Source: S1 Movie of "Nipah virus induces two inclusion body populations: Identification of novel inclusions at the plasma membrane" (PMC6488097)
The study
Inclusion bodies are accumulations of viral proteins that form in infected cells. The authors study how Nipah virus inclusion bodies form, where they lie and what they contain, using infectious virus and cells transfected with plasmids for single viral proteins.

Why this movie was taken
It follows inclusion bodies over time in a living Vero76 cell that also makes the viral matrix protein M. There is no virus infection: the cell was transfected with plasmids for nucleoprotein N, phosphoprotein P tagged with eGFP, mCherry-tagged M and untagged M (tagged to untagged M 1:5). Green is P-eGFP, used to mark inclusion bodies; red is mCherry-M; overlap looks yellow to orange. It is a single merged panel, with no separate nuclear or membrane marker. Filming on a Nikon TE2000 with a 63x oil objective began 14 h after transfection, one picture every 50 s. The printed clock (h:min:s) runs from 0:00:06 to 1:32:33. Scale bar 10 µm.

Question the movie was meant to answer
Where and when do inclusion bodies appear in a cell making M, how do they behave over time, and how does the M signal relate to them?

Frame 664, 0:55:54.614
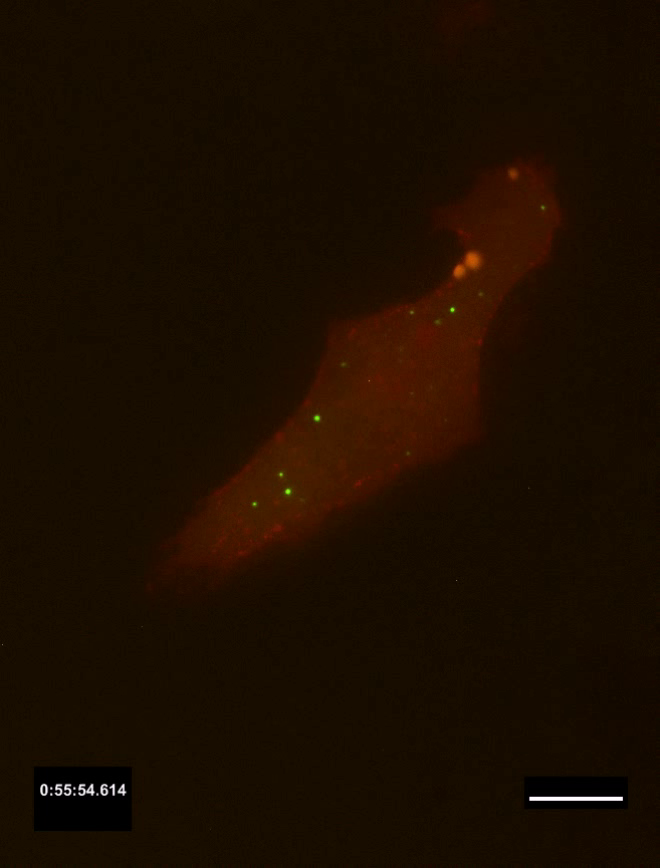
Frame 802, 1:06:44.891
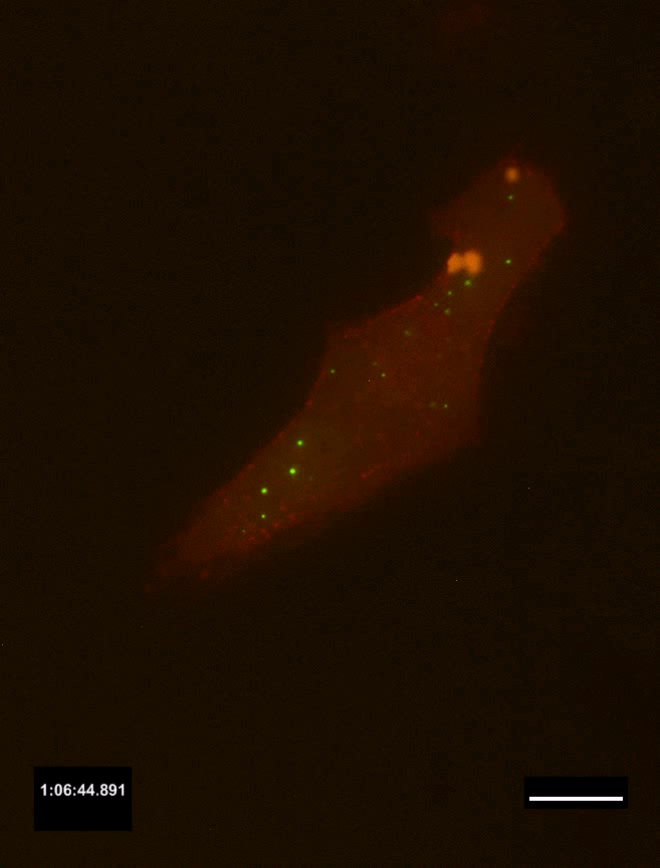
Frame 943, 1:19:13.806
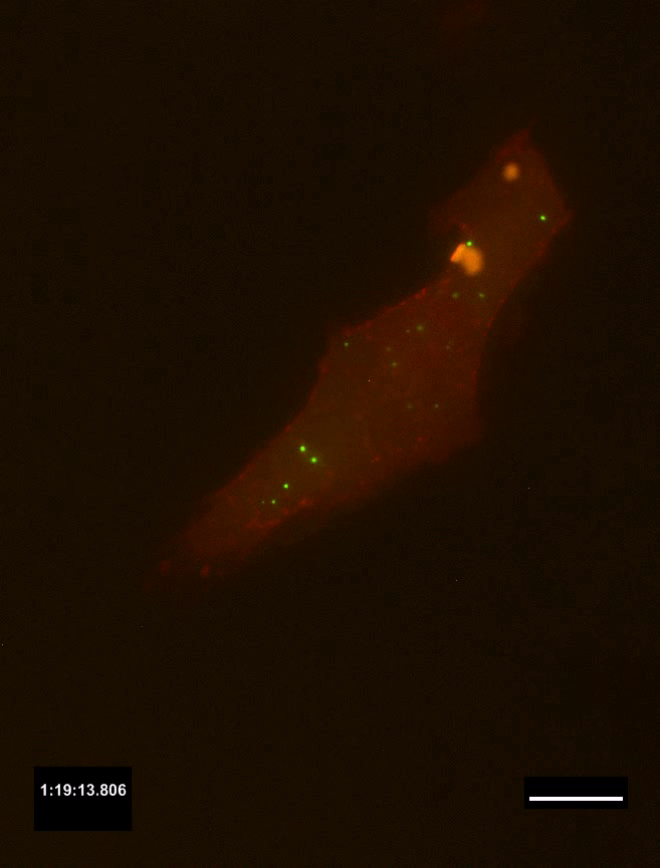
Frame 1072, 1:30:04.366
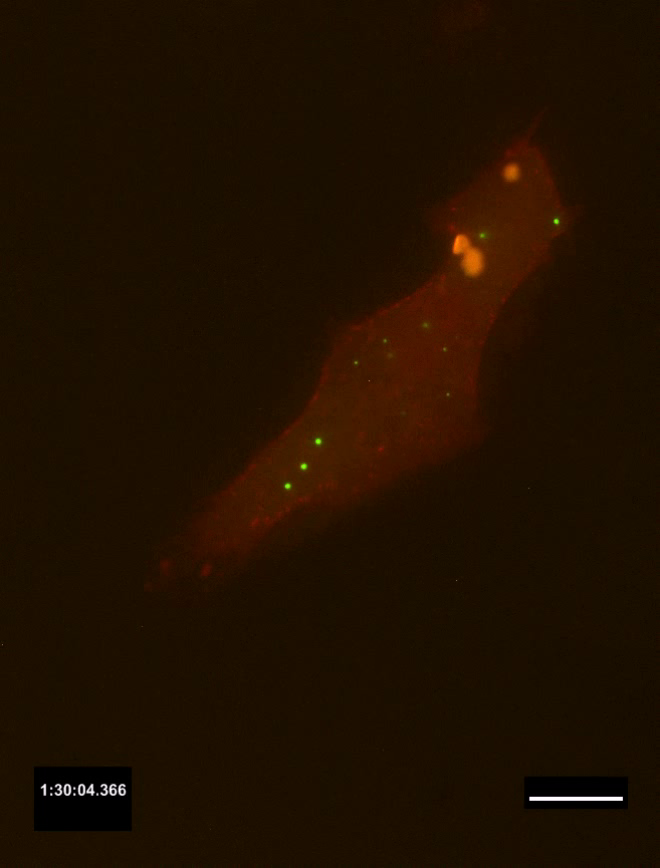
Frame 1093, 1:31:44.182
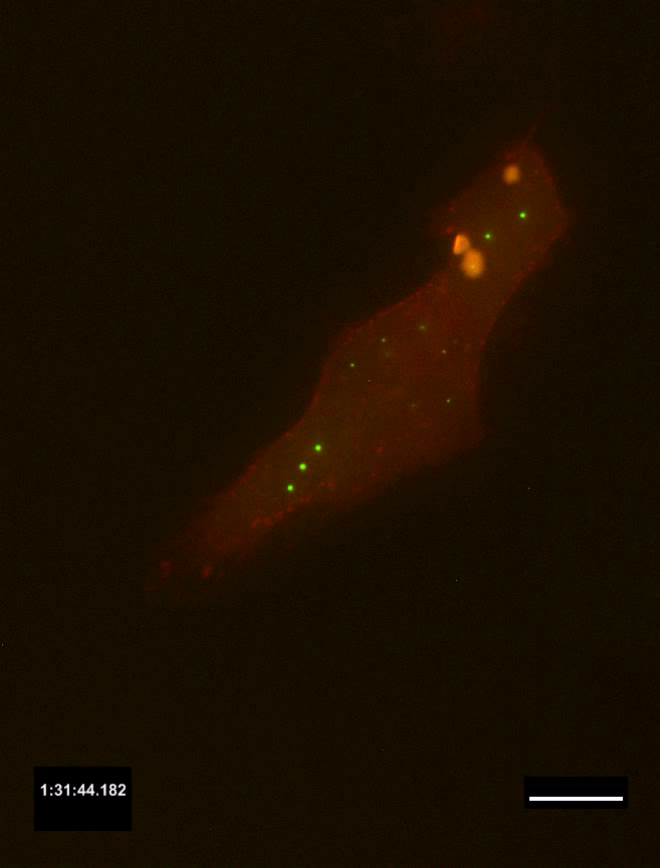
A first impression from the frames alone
The marginal body slides past its fixed partner, so the doublet swings through more than a right angle in one direction. Frames: at 47:34 the smaller marginal body lies on the nucleus-facing side of the inner body. By about 1:06 it lies level with it, and by 1:32:33 it lies on the far-end side. The inner body stays within a few tenths of a micrometre of its first position, while the marginal one moves about 4 µm along the margin without clear reversal. Their centres come closest around 1:14-1:19 and then separate. This one passing movement can account for what the notes read separately as contact, broadening of the bridge, a bar shape and a return to two lobes. It also qualifies the statement that the bodies stay in place. Inference: the marginal body may be anchored to membrane or cortex that flows toward the hook, while the inner one is held differently. Remaining unmixed during such slow, long contact fits a gel-like or membrane-separated body. Displacements are estimates from contact sheets.

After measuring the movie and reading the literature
One viral clump slowly passes a fixed partner
In one cell making Nipah virus proteins, a clump at the cell edge crept about 3.7 micrometres in 46 minutes past a neighbouring clump that stayed put; what carried it, and whether the two really touched, was not tested.

What could not be tested comes first. There is one pair of bodies, in one cell, and no actin or membrane label, z-stack or inhibitor. The control movie S2 lacks M and has no membrane bodies. The cause of the motion, and whether the bodies touch, therefore stay open.

The motion itself is real. Nipah inclusion bodies containing matrix protein form under the plasma membrane; the paper says they "did not move and fuse with each other in the cytoplasm". Here two spots appear on the concave margin around frame 547. Over about 46 minutes the line joining them turns from 235 to 124 degrees, with no reversal above 3.1 degrees. One body moves 3.7 µm; the other ends about 0.2 µm from its start, and a third body at the tip is steady. Simple peak finding agrees in 10 of 12 frames; at frames 907 and 957 it sees only one peak, so the closest approach (1.5 µm, about 1:21) depends on the fit. Both ends of the moving body advance at near-constant length after frame 757, and its partner does not turn, arguing against one-sided growth and rigid rotation.

The "inner" body also began on the margin. The edge then advanced around it. One body kept with the edge and the other did not.

Carriage by the edge is plausible but only partly supported. The lobe moves along the margin at 57-67 nm/min, and a clump behind it moves 2.7 µm the same way at 71 nm/min. But two other streaks there did not move. Automatic tracking found movement towards the hook in only 3 of 6 bay tracks and 5 of 12 on the opposite margin, and late bay puncta ran at 19 nm/min while the lobe kept its pace. Directed cortical flow is not shown; local shape change is a serious rival.

The gel-like inference cannot be drawn from this movie: focus probably changed around frames 541-631, both lobes have the same colour, and they were unresolved at closest approach. FRAP has since shown low internal fluidity in such bodies.

Fig 4B shows the middle of this turn, 1:07:30-1:20:00, captioned as one inclusion and used for a green body passing. Figs 2, 3, 9, S1 and S12 show fixed cells or a model. The nearest opened work reports small Nipah M puncta moving along F-actin. What remains new is one measured passage, a modest qualification of "did not move".

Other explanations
(1) Local shape change or crowding in the filling bay pushes the lobe, without attachment to a flowing edge. For: late bay puncta are slow while the lobe is not; opposite margin moves in parts too. Against: early and middle clump speeds match. 0.30. (2) Growth at the front with loss at the back, or transient merging around frames 907-957 and re-splitting. For: only one peak resolves there, valley ratio 0.95, same colour in both lobes. Against: smooth track, both ends advance at near-constant length, a notch and a brighter marginal plate remain visible. 0.10. (3) Bodies at different depths that never touch. For: widefield, single plane, nuclear red fades at frames 541-631, suggesting a focus change. Against as cause of the motion: the track continues smoothly long after. 0.06 for the motion; contact is undecided. (4) Stage drift, whole-neck or rigid rotation: inner and third bodies fixed, inner axis does not turn. 0.02. (5) Tracking swap or pull from the crossing green body: red track smooth, peaks agree before and after. 0.02.

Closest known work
Nearest opened: PMC12448087 (passages read): small Nipah M puncta in TIRF stay on or move along F-actin, others move laterally away; same idea that M sites travel at the membrane, but small puncta, M only, no pair passing. PMC6488097 (source, opened): same doublet in Fig 4B, passage not described. PMC12711151 (passages read): Nipah IB-PM-like structures have low internal fluidity by FRAP, called gel-like; the material conclusion is therefore already published; no movement of one past another in the passages read. PMC2777510 and PMC6624021 (abstracts only): virus particles drift with retrograde actin flow; signalling condensates move with actin. Left as new: the measured 3.7 µm, 111-degree passage of one large N/P/M membrane body past a fixed neighbour, in one pair.

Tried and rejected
First two-Gaussian fit locked onto the margin and was discarded. Edge depth after about frame 757 near the lobes is contaminated by the hook. Windowed cross-correlation is coarse and barely better than zero shift; it gave 0 to 215 nm/min on the bay margin, with one -26 and several zeros in the far segment, and mixed signs on the opposite margin. Hand-seeded tracks on the opposite margin: 59, 26, 10, -5 nm/min. Automatic tracks added on review: bay 3 of 6, opposite 5 of 12 above 30 nm/min. Third-body position at frame 607 ignored as too dim. S2 spot-pair counts included clock text and scale bar and are not used. Lobe G/R ratios are alike (0.45-0.58), so colour cannot show mixing or its absence.

